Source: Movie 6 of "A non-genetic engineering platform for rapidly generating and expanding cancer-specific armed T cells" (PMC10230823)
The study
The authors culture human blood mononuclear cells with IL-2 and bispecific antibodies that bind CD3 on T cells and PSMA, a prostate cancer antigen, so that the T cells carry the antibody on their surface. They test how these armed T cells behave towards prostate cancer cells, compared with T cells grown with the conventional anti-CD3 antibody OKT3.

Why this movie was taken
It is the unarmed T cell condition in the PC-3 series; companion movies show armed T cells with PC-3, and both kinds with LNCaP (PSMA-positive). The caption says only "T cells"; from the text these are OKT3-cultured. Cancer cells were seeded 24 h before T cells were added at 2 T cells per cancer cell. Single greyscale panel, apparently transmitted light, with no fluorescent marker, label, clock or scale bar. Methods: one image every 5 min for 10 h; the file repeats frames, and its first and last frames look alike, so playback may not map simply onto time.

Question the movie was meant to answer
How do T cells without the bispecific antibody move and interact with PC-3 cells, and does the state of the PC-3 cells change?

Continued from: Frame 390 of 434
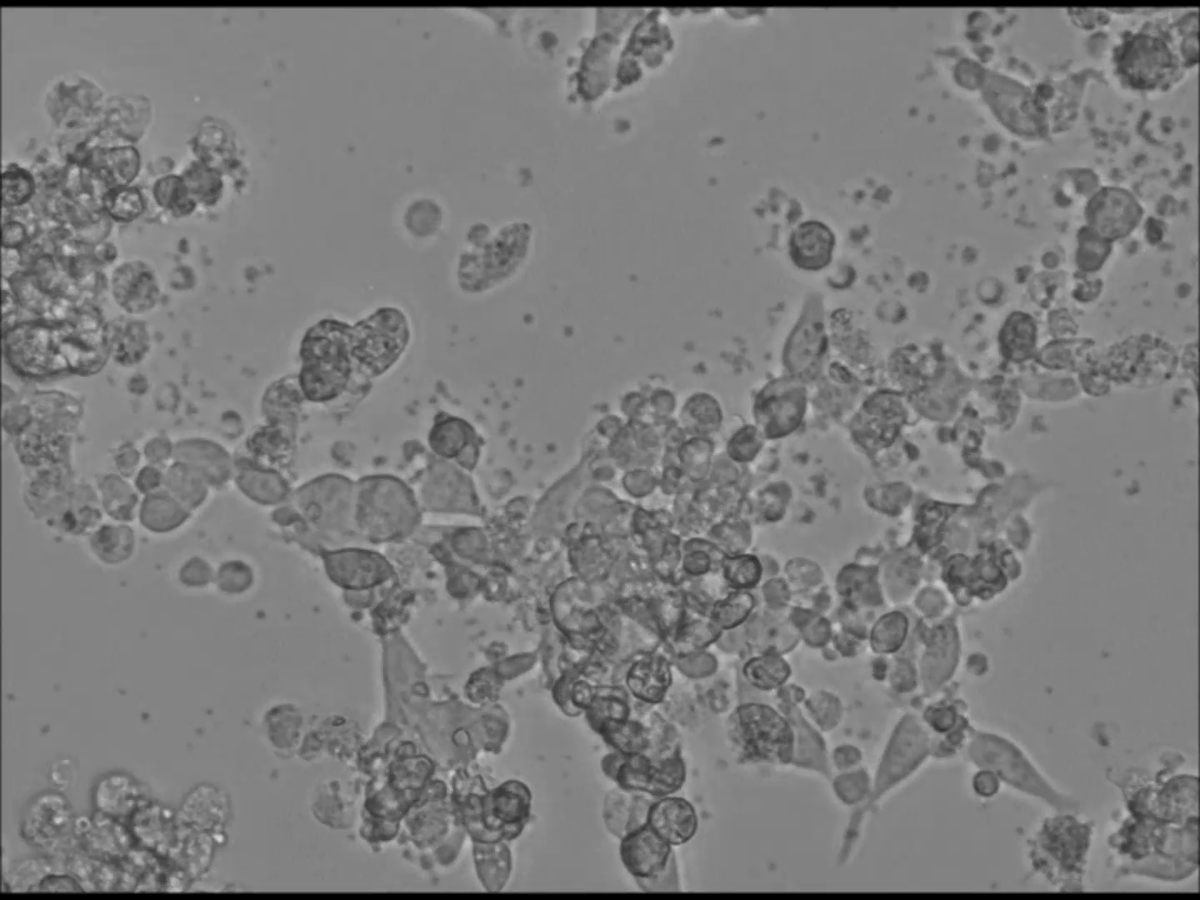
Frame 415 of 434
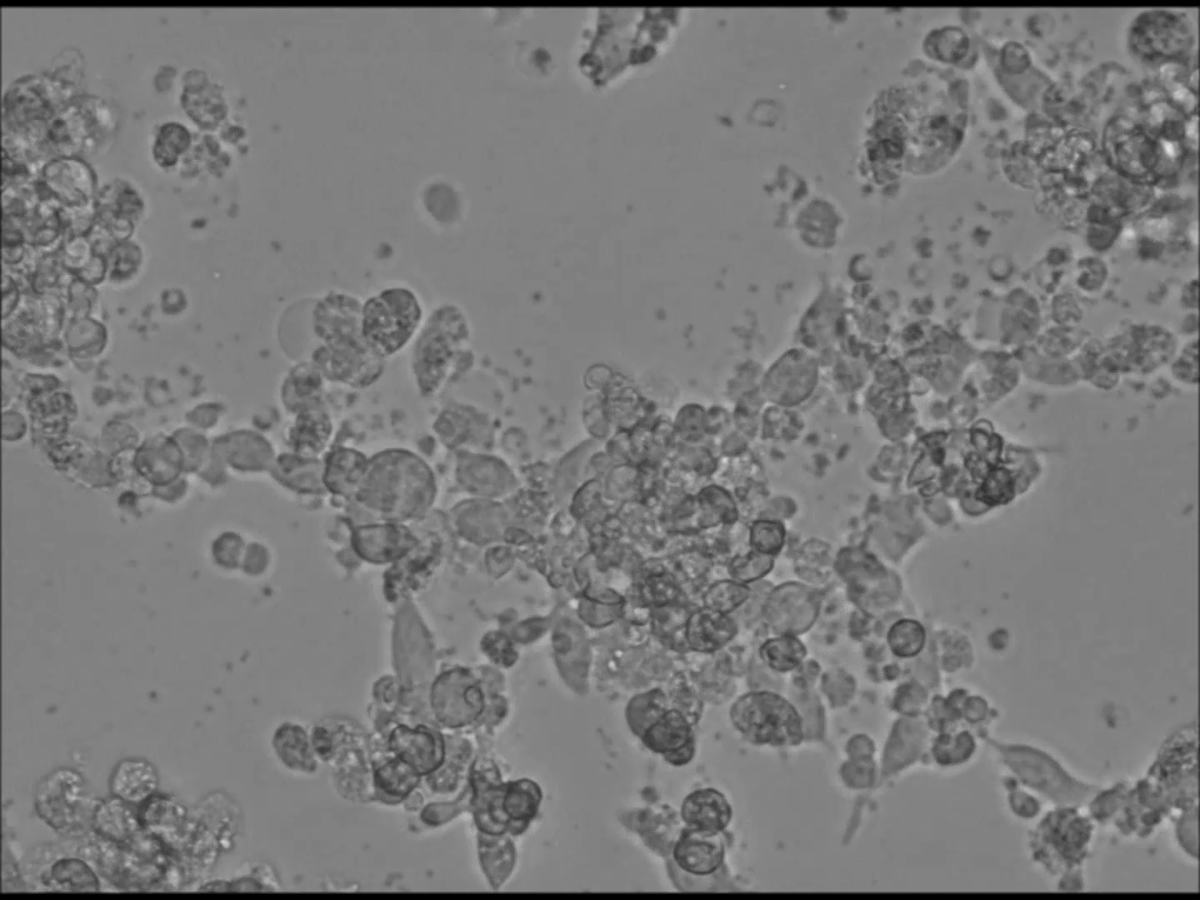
Cancer cells are still losing their grip around the core, and some already detached cells now break down. The flat cell just above the two spindles stays spread through about half the interval, then quickly becomes a knot of rounded bodies, the same delayed collapse beside small round cells. In the left arm, one of two large adjacent cells crumples early into a granular knot, while its partner only rounds up. The column below the core breaks early and draws up into a compact clump, as expected when cells lose anchorage but keep their junctions. In the floating group above the left arm, the last 5 min step turns dark cells pale and granular and one puts out a large, pale, smooth balloon. Loss of contrast together with ballooning fits secondary necrosis, with the membrane failing after apoptosis.

Below the left arm, a broad cancer cell loses its flat base, leaving a spindle beside a large round cell, so death and mitosis both fit. The denser upper right corner mostly reflects drifting aggregates. Both spindles persist, the left one narrower, so susceptibility remains uneven.

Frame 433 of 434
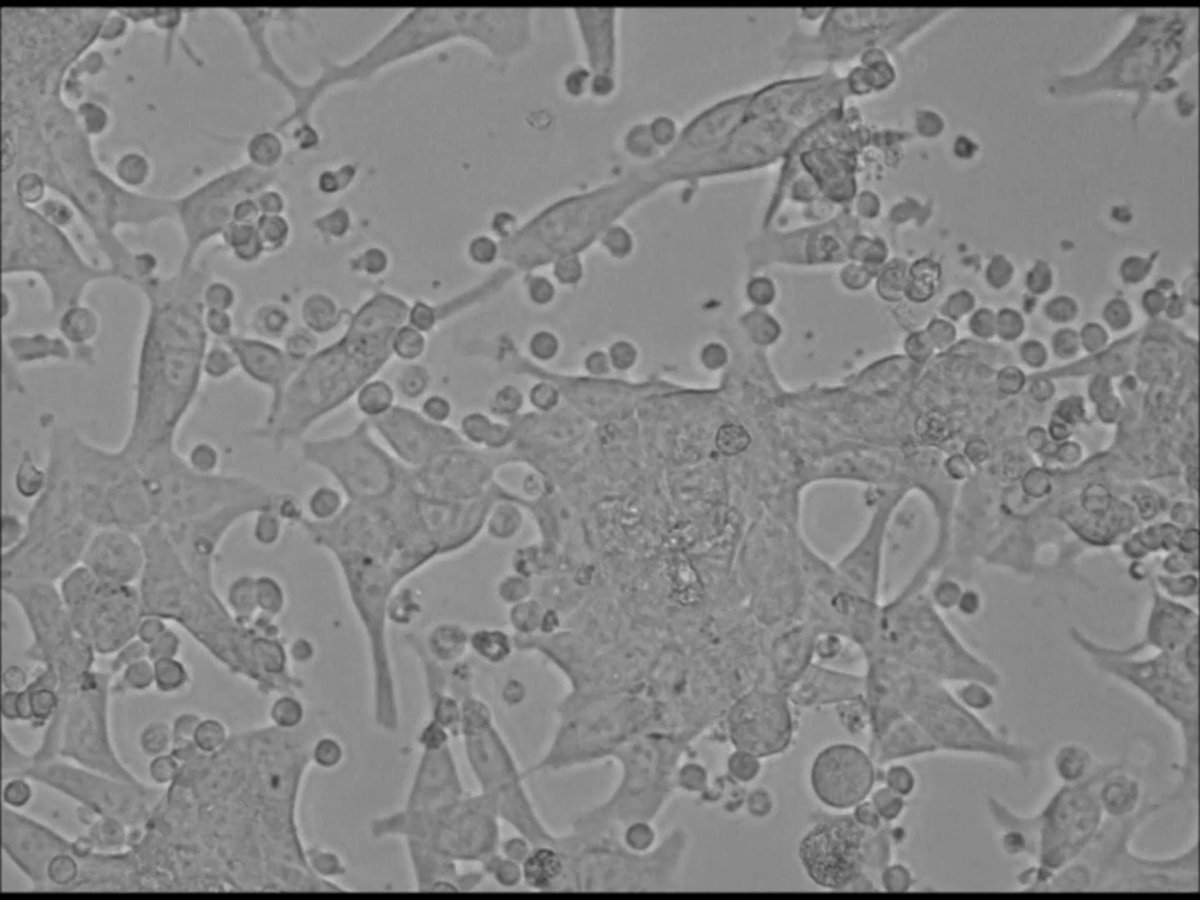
The cancer cells did not recover: the intact island, its spindles and even the granular and smooth round cells noted at the start reappear in a single step, so the file has returned to its opening image. Re-adhesion and spreading could not rebuild the same cells in the same places at once.

Before that jump, loss of adhesion continued. The spindle beneath the left arm stayed spread briefly, then shrank to a granular strand and joined a clump of rounded bodies. The core kept contracting into a mound, its brighter bodies partly due to focus. Of the two spindles below the right-hand sheet, the right one shortened late and left its neighbours, while the left and a tapered cell under the core still held.

By the true end, close to 10 h, most cancer cells in view had detached, rounded or fragmented, so "uneven" described timing more than outcome. Early T cell contacts, sudden blebbing and late ballooning support cytotoxicity. If the T cells were unarmed as captioned, alloreactive or NK-like recognition would be needed; if they were armed and the targets PSMA-positive LNCaP, the antibody bridge explains it more simply. Without a death marker or cancer-cell-alone control, culture stress could also contribute.

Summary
T cells normally sample target cells through brief adhesions and kill when strong receptor engagement triggers perforin and granzyme release. Here T cells gathered on spread cancer cells, which were mostly lost over about 10 h. The file holds 120 distinct images, matching one every 5 min, so frame 217 is 5.0 h. At frame 1 the cancer cells formed spindles and a confluent island, with a few already damaged. By frame 19 (25 min) a spindle lined by T cells had rounded and blebbed within one 5 min step, and by frame 55 (1.25 h) several marginal cells had contracted. Through frames 109-217 losses continued where T cells gathered and the island opened, while other cells rounded, divided and respread. From frame 264 to 358 (6.1-8.2 h) cells blebbed, rounded and clumped at the margins and in the core, and some losses followed loss of a neighbour. At frames 343 and 415 dying cells turned pale and ballooned, as if membranes had failed. Cell-free dish rose roughly from a quarter to two fifths of the field by the end. Frame 433 returns to the opening image, so it is not recovery.

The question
The movie shows that these T cells moved, clustered on cancer cells and changed contacts (frames 55, 109, 304, 329), and that most cancer cells went from spread to rounded or broken (1, 217, 325, 358, 415), though some divided (30, 55, 124, 185, 264). T cell contact before blebbing supports cytotoxicity but does not prove it, because there is no death marker or cancer-cell-alone control. Whether these are unarmed T cells on PC-3 is doubtful. The cancer cells and file format match files 2 and 4, captioned LNCaP, while file 1, captioned unarmed T cells with LNCaP, matches the PC-3 files 7 and 9. In file 4 the cells collapse much as here; in file 2 similar cells stay spread for as long while many T cells crawl among them, which makes culture stress alone less likely. The pattern would fit files numbered in the order 1=Movie 10, 2=Movie 1, and so on, making this Movie 5, hole-knob antibody-armed T cells with LNCaP. That is my inference, not something the movie proves. If so, PSMA bridging is the simplest cause, and a PSMA engager was reported not to bind PC3 (PMC9727128). If the caption is right, alloreactivity, NKG2D, which lets CD8 T cells kill tumour cells without MHC-I (PMC10518253), or residual NK cells would be needed. The authors' original files should settle this before the movie is read as a background control.

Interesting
Contacted cancer cells often stay spread, then collapse within one or two 5 min steps (frames 16-19, 271-278, 354-358). Sublethal hits may add up to a caspase threshold, as described for other solid tumour cells (PMC8410835). I am fairly confident of the pattern, less of the cause. Track contact number and duration with a caspase-3 reporter and calcium dye, with and without perforin or caspase inhibitors.

Loss of one cancer cell is often followed by shortening of its neighbours, and detached cells stay joined as clusters (frames 217, 311-322, 358-379). On the left of the island one cell blebbed first and the next narrowed about 10 min later. Tension and junctions may spread detachment beyond the cells T cells hit. Confidence is moderate. Laser-ablate single cells without T cells, or inhibit myosin II or block cadherins, and measure neighbour loss.

Cancer cells divide beside collapsing neighbours (frames 30, 124, 185, 264). Division might replace losses, but mitotic rounding could also weaken the sheet or expose cells to T cells. One cell let go of the dense aggregate as it rounded (frames 232-239). Division itself is fairly certain; any link to attack is a guess. Use a histone reporter and compare death in mitotic and interphase cells, with and without T cells.

